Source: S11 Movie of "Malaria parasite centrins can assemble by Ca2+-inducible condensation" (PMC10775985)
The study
The authors examine how centrins, small calcium-binding proteins found at centrosomes, assemble in Plasmodium falciparum. They use purified proteins and live parasites growing in human red blood cells. There the parasite multiplies by schizogony: several rounds of nuclear division, then budding into daughter cells. Its centrosome is called the centriolar plaque.

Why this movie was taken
To follow centrin over time in a living parasite that makes too much of it. The parasite (3D7-DiCre strain) carries the pFIO+ plasmid, in which rapamycin, given about 48 h before imaging, switches on PfCen1-GFP from the strong hsp86 promoter. It is filmed during entry into schizogony at 37°C. Green: PfCen1-GFP. Magenta: SPY650-Tubulin, a live microtubule dye. Left panel: PfCen1-GFP only; right panel: both channels. Spinning disk, maximum intensity projection, one frame every 5 min, printed clock 0 to 1020 min. Each panel is 15 x 15 µm.

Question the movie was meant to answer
How is PfCen1-GFP distributed in the parasite over time, and how does this relate to the microtubule signal?

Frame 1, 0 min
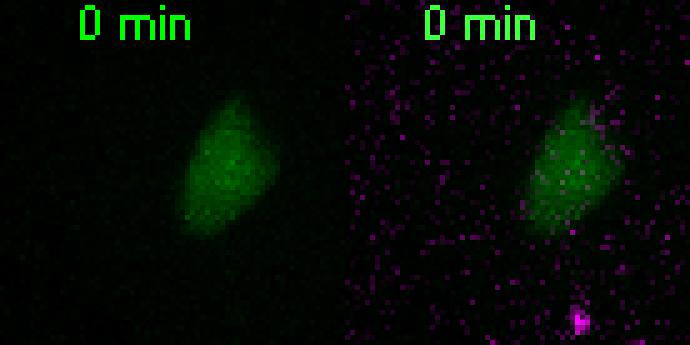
The parasite is probably still a trophozoite, growing before its first nuclear division, with PfCen1-GFP dissolved throughout its cytoplasm. The signal fills an angular body about 4 by 6 µm and has no distinct focus. This outline fits the irregular shape of a feeding trophozoite; the surrounding red cell is unlabelled. A dim nuclear pool cannot be excluded, because the projection stacks all depths.

In schizogony, nuclei divide repeatedly inside intact envelopes without immediate cytokinesis, and daughter merozoites bud only at the end. Each mitotic nucleus is served by a centriolar plaque, which lacks centrioles. From other work, centrin occupies its outer, cytoplasmic part, while microtubules grow from an inner, chromatin-free compartment within the nucleus. Centrins bind calcium through EF-hands, and some can self-assemble.

Here the hsp86 promoter supplies excess PfCen1, testing whether the surplus stays soluble, loads onto centriolar plaques or assembles elsewhere, and whether that depends on mitotic onset. SPY650-Tubulin supplies the mitotic reference, and no hemispindle or spindle is recognisable yet: the parasite shows only scattered noise-level signal, with a faint patch at its margin that I would not interpret. The one strong tubulin spot lies well outside the GFP-filled body, so it cannot be assigned to this parasite's nucleus. At this point, excess centrin is present without visible assembly.

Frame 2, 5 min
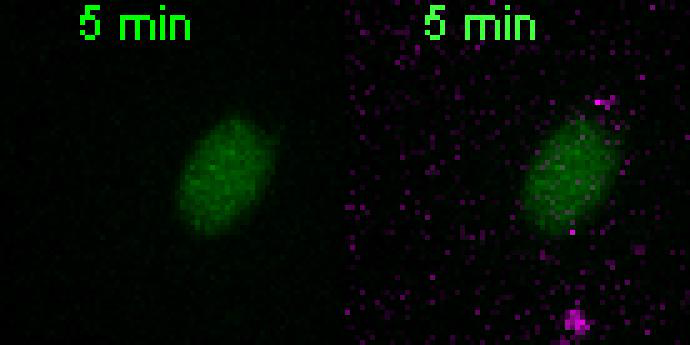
The parasite has changed shape within five minutes, while its excess PfCen1-GFP remains soluble. The pointed end and angular side seen at the start are gone, and the GFP now fills a smoother oval of about 4 by 5 µm. The cell probably pulled in a cytoplasmic lobe, since trophozoites are soft and known to change shape inside the red cell. A rotation of the parasite or its host could give the same projected outline.

PfCen1-GFP followed the new outline without gathering into a focus, as expected of a freely diffusing protein. The slight graininess is no larger than pixel noise, so I see no assembly.

Microtubules give no sign of mitotic onset. The small tubulin cluster near the retracted end now lies outside the GFP-filled cytoplasm, so it is not evidence of a hemispindle, and the stronger distant spot also remains separate from this parasite.

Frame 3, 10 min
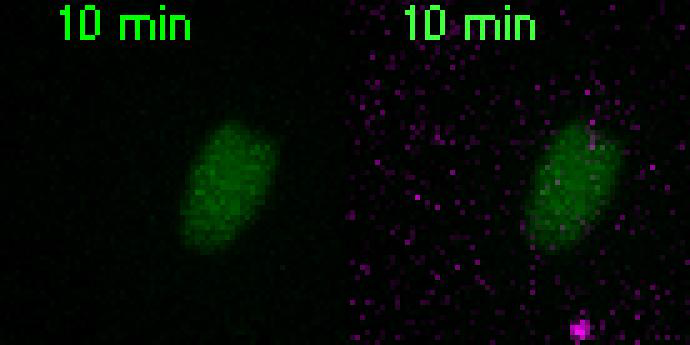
The parasite is still reshaping while its excess PfCen1-GFP stays soluble. The cell has lengthened slightly and narrowed, to roughly 3.5 by 6 µm, and a blunt corner has returned at the end that looked rounded five minutes ago. The earlier rounding therefore looks like one phase of a reversible fluctuation rather than a lasting retraction. Either the soft trophozoite is flexing or it is turning inside its red cell; a projection cannot separate the two.

PfCen1-GFP fills the new outline at similar brightness and forms no focus that stands out from pixel noise, so neither centriolar plaque loading nor self-assembly is visible.

The small tubulin cluster beside the parasite is no longer at its previous position. A few tubulin-positive pixels now overlap the cornered end, but they are too faint and brief to call a hemispindle. The stronger spot persists well away from the parasite, so there is still no sign of mitotic onset.

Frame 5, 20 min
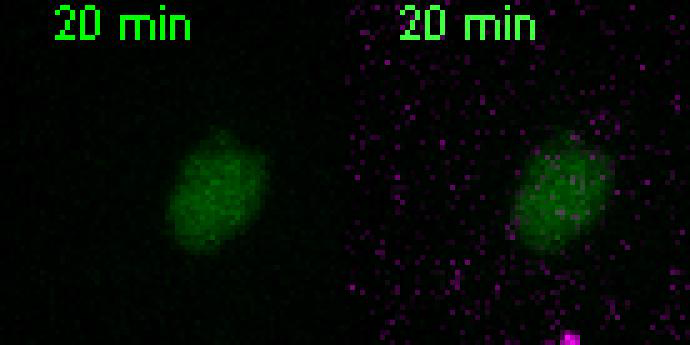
The parasite remains in its pre-mitotic state, with a flexible outline and its excess PfCen1-GFP still soluble. It first narrowed a little further, then within five minutes became broader and shorter, now roughly 4 by 5 µm, with a dim, tapering tip at one end. Because projected GFP brightness falls where the cytoplasm is shallow, that tip is probably a thin cytoplasmic lobe, or an end tilted out of focus. This second swing between elongated and compact strengthens the reading of reversible flexing or turning, rather than progressive rounding toward schizogony.

PfCen1-GFP follows each shape with no lasting focus, so even abundant centrin is not visibly assembling at this stage.

A few more tubulin-positive pixels overlap the parasite, but they are scattered and no brighter than the background speckle. They do not define a hemispindle, and the strong spot is still outside the cell.

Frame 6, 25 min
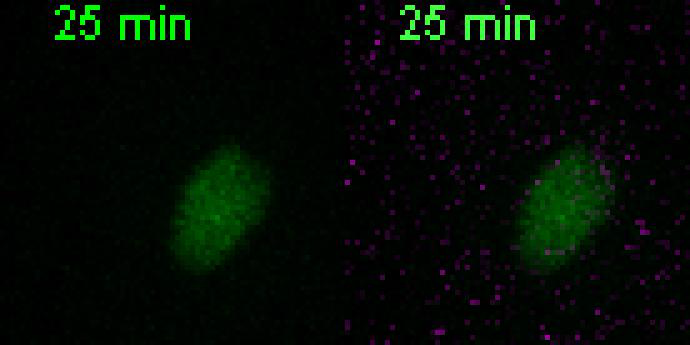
The parasite is still pre-mitotic and flexing or turning, with its excess PfCen1-GFP soluble. It has narrowed and lengthened again, to roughly 3.5 by 5.5 µm, close to its form at 10 min, and the dim tapering tip is gone. That tip was therefore short-lived: either a thin lobe drawn back within five minutes or an end that tilted into a different projection. The parasite has also shifted by about 0.6 µm, but this is not its own locomotion: over the first 20 min it and the tubulin spot outside it both moved about 1 µm the same way, so the whole field is drifting. Drift moves an outline without reshaping it, so the shape changes still belong to the parasite or its red cell.

PfCen1-GFP still fills the body out to its edges. One slightly brighter point near the middle is only about a pixel wide, so it needs to persist before I would call it centriolar plaque loading or assembly.

Tubulin-positive pixels along one flank and near one end form no coherent hemispindle. The strong distant spot lay at the edge of the imaged field and has probably drifted out of it, so its loss says nothing about this parasite's mitosis.

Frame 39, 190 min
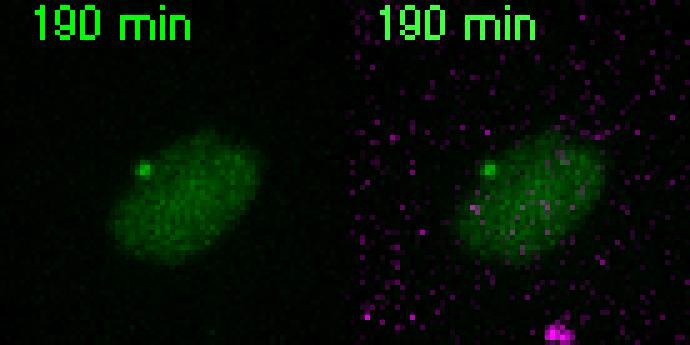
The growing parasite has begun to assemble some of its excess PfCen1-GFP, with no recognisable spindle. Its projected area has risen steadily by about 60% since 0 min and the cell now measures about 4.5 by 7 µm, as expected of a feeding trophozoite. A compact focus under 1 µm across stands out at its margin, while most PfCen1 remains dissolved. The pool is about 10% dimmer than at the start, perhaps from dilution by growth, bleaching or a thinner cell, so assembly did not follow a visible rise in concentration.

A focus first rose above the graininess at 135 min, was seen again at 150 min, and has been detectable at nearly every time point since 160 min, at different places along the rim. If it is one body, it is mobile and crosses up to about 4 µm in five minutes. That fits a free cytoplasmic assembly, possibly a centrin condensate whose formation was triggered by something other than concentration alone, such as calcium, better than a centriolar plaque anchored to the nucleus. Repeated formation and dissolution remain possible.

No tubulin signal accompanies the focus. A speck of tubulin near the cell centre at 180 min lasted one frame, and the strong spot lies outside the parasite. Visible centrin assembly therefore precedes any detectable spindle here.

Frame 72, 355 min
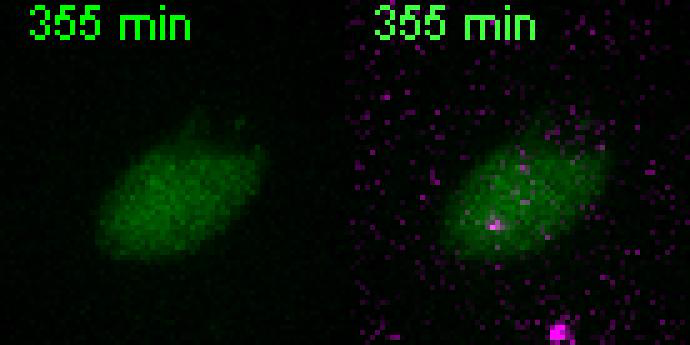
The parasite has gathered more PfCen1-GFP into a mobile focus, and microtubules have probably begun to organise at the opposite end of the cell. The cell first shortened and lost about a fifth of its projected area near 240 min, probably by turning or thickening, and a GFP-poor indentation then became evident at one end. The indentation could be the food vacuole excluding cytosol, but the vacuole is unlabelled. The focus settled at a pointed lobe beside it, became nearly twice as bright as at 190 min by 300 min, and from 335 min travelled about 3 µm across the indentation to its other side in 15 min. Such wandering supports a free cytoplasmic assembly over a plaque anchored to the nucleus.

The focus is now missing, having been bright five minutes earlier. A focus also vanished at 235, 255 and 285 min and was back at the next time point, so leaving the imaged depth is likelier than dissolving.

At the end away from the indentation, tubulin has recurred at one site for about 75 min, once as a curved streak, and is now a cluster under 1 µm that clearly exceeds the background. Elsewhere, dynamically extending hemispindles precede the first mitotic spindle in single-nucleus parasites [PMC8473725], so an early hemispindle is likely. No PfCen1-GFP focus has stayed beside it, so centriolar plaque loading is not evident.

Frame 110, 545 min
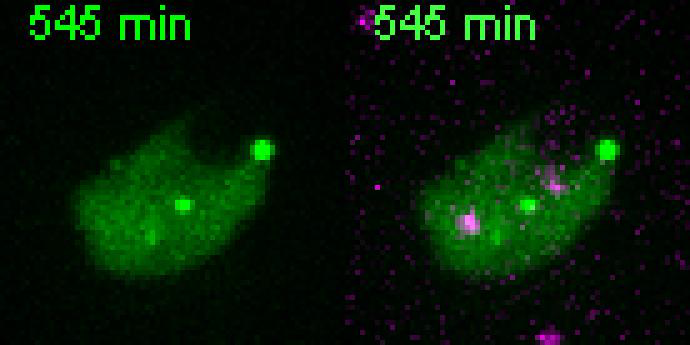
The parasite has probably completed its first mitosis. One tubulin array brightened and became compact, about 1.2 µm across, from 370 to 485 min; it stretched to about 2.6 µm at 490 min, broke up by 495 min, and gave way to two faint patches. From these two arrays have now built up about 4 µm apart, one toward each end. In other P. falciparum parasites a compact mitotic spindle likewise stretches and is replaced by two hemispindles [PMC8473725], so these are probably arrays of two daughter nuclei, though DNA is unlabelled. The array near the GFP-poor indentation is still weak, and food-vacuole background may add to it.

No PfCen1-GFP focus stayed near the first spindle: the nearest was usually over 3 µm away, so visible centrin assembly was not needed at its poles, although the bright soluble pool could hide a small plaque. The main focus wandered around the indentation, dimming or disappearing repeatedly, until 430 min; since 435 min it has held at one pointed tip. A smaller focus has moved through the cell by over 1 µm between frames since about 500 min, and fainter ones come and go. Unequal sizes and free movement fit cytoplasmic assemblies better than matched centriolar plaques.

The cell is now about 9.5 µm long including its lobes, and its soluble pool is about 30% brighter than at 355 min, so assembly has not exhausted it, probably because synthesis continues.

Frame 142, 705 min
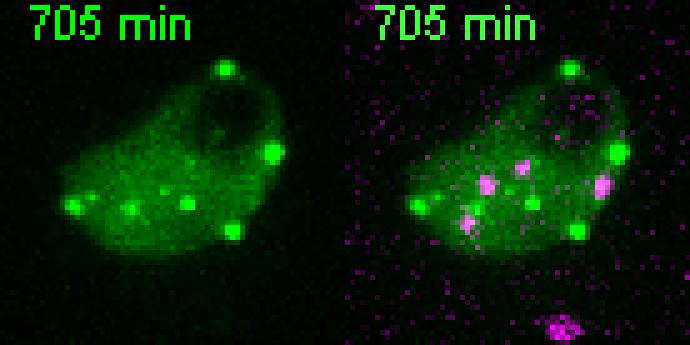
The parasite is now very probably in schizogony, having gone through a second cycle of microtubule assembly and breakdown. The two arrays became compact and bright, the one nearer the indentation spread and broke up from about 625 min, and the other followed within about 10 min. Only faint, scattered tubulin remained until about 665 min. Four arrays then built up unevenly and are all clear now. One array, then two, then four is what two rounds of nuclear division would give, although one mitotic nucleus can hold two arrays and DNA is unlabelled.

Surplus PfCen1-GFP has formed more assemblies: two bright foci became about six by 600 min, while the same two arrays stood unchanged, and there are about seven now. Four bright ones lie along the cell edge and one inside, all over 1 µm from an array. Most stay in place, while the one at the far tip slides about 1 µm along the rim. A fainter focus has stayed 0.7–0.8 µm from one array for most of the last 30 min, the best candidate for centriolar plaque loading. In so crowded a cell some foci will lie this close by chance, so most are probably ectopic.

The soluble pool brightened until about 660 min and has begun to dim. Thin cytoplasm now encloses the former indentation, making a food vacuole 2.5–3 µm wide more likely.

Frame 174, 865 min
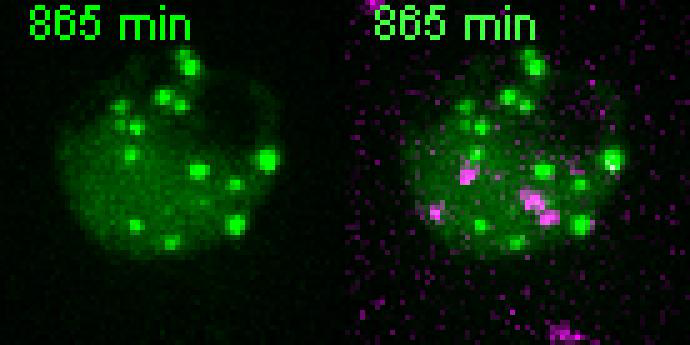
The parasite is still in schizogony, and its microtubules have been through a third round, this time out of step. The four arrays stayed bright until about 765 min. One then thinned into a streak and vanished by 775 min, the flank array faded over the next 15 min, and the central pair broke up last. Only faint, shifting tubulin remained until about 830 min, and about four arrays have since reformed. Asynchronous spindle elongation is usual in later P. falciparum divisions [PMC8473725]; here the array count did not double, so whether every nucleus divided is unclear. The array near the centre is now two-lobed, possibly a dividing spindle or two neighbours.

Surplus PfCen1-GFP is spread over about a dozen foci, up from about seven, a number reached by about 770 min. They therefore clearly outnumber the arrays. Six or seven crowd beside the presumed food vacuole, while two large ones remain on the flank. Several neighbours have stayed side by side without merging. One focus has kept beside an array, at times at its end, for about 20 min, making it the best candidate for a centriolar plaque. Another overlapped the central array and is now about 1.5 µm from one lobe, so proximity alone does not show attachment.

The cell rounded up around 800–815 min to about 9 µm across. The soluble pool is nearly 20% dimmer than at 705 min, perhaps from uptake into foci, dilution or bleaching.

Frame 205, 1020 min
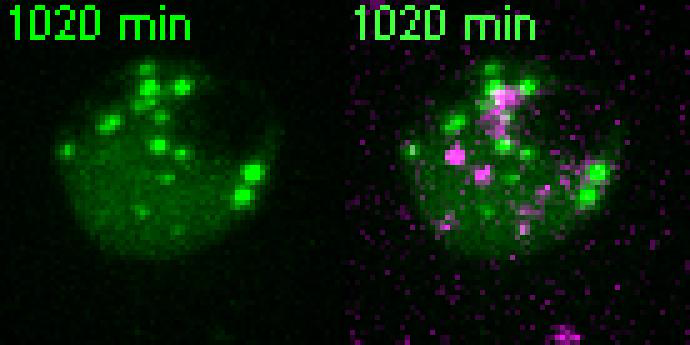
The parasite is still in schizogony with no visible budding, and its stock of PfCen1-GFP foci has stayed level at about a dozen, while its microtubules became more numerous and then partly faded. The two lobes of the central array separated to about 1.3 µm by 890 min, and about five to seven arrays were present from 900 to 980 min. Those two then dimmed, leaving two compact arrays in the cytoplasm-rich half with no bright focus within about 1 µm. The earlier plaque candidate was either lost or not a lasting attachment.

Tubulin-channel signal has meanwhile spread onto the centrin foci. The large flank foci carried almost none while equally bright before 860 min, but have shown it repeatedly since about 880 min, and over half of the time points since 960 min show it at bright foci generally or nearby; a broad tubulin patch has also formed among the crowded foci beside the presumed food vacuole since about 965 min. Its late onset argues against simple GFP bleed-through. Tubulin or dye may be collecting on the foci, or plaques and spindles may now be crowded there.

The two large flank foci, about 3 µm apart at 865 min, overlapped at 900 min, parted to about 2.5 µm, overlapped again around 940–955 min and now lie about 1 µm apart. These assemblies therefore do not readily coalesce; they may be gel-like, tethered or merely overlapping in projection. The soluble pool is about 10% dimmer than at 865 min but far from exhausted.

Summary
The parasite makes surplus PfCen1-GFP from a strong promoter while it grows, then enters schizogony, where nuclei divide repeatedly before any budding. PfCen1 was dissolved in a soft, probably trophozoite-stage cell about 4 by 6 µm until a mobile focus first appeared at 135 min and became regular from 160 min. Tubulin flickered at one site from about 280 min, then formed one compact array (370–485 min). It stretched, broke up and was replaced by two arrays (about 545–620 min); these broke up and were replaced by four (about 695–765 min). A third, asynchronous breakdown was followed by about four arrays at 865 min and five to seven from 900 to 980 min. This sequence fits successive nuclear divisions, although DNA was unlabelled. Bright foci rose from two at 565 min to about six at 600 min and a dozen by 770 min, then levelled off. The cell ended just over 9 µm across, not visibly budding. The soluble pool brightened by about half until 660 min, while foci were forming, then dimmed but never disappeared. Surplus centrin therefore probably self-assembles in the cytoplasm on its own schedule. Assembly began without a visible rise in pool brightness, so a trigger such as calcium remains possible but was not measured.

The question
PfCen1-GFP starts diffuse, then divides between a persistent soluble pool and a growing set of foci, many near the cell edge or the presumed food vacuole. The first focus precedes any lasting tubulin array by more than three hours, and none stayed near the first spindle. Foci later outnumber arrays, and through about 900 min bright ones lie near arrays no more often than random points in the cell would. They persist while arrays break down and rebuild. Most therefore look ectopic. In a companion movie of another overexpressing schizont, a bright focus lies about 0.4 µm from a tubulin array, and a bright focus, presumably the same, is over 3 µm from it five minutes later, so some foci may start at plaques and leave them. Late in this movie, tubulin-channel signal appears on or near many foci. Without a plaque marker, true centriolar plaque loading is unresolved. Weak early microtubules may be missed, and one cell without an uninduced control cannot establish cause.

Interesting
1. Two large flank foci overlapped and parted twice after 865 min without merging, whereas purified PfCen1 in a companion movie forms droplets that deform and join within minutes of adding calcium. Mature assemblies in the cell may be gel-like or tethered (moderate confidence; projection could fake contact). FRAP and faster 3D imaging would test exchange and fusion.

2. Tubulin-channel signal was almost absent from the bright flank focus from 440 to 860 min, then appeared there and on other foci; by 960–1020 min about half of bright foci showed it. Late foci may recruit tubulin or dye, or spindles may be crowding against them beside the vacuole (moderate confidence in the change, low in its cause). Tubulin immunolabelling with nuclear and plaque markers would distinguish these.

3. The flank focus swings by over 1 µm roughly every 25 min. This is mainly whole-field drift: the parasite shows the same 25 min rhythm, and the tubulin spot outside the cell shifts with it (high confidence). Drift cannot explain the early shape changes, the moving first focus or the changed spacing between foci.

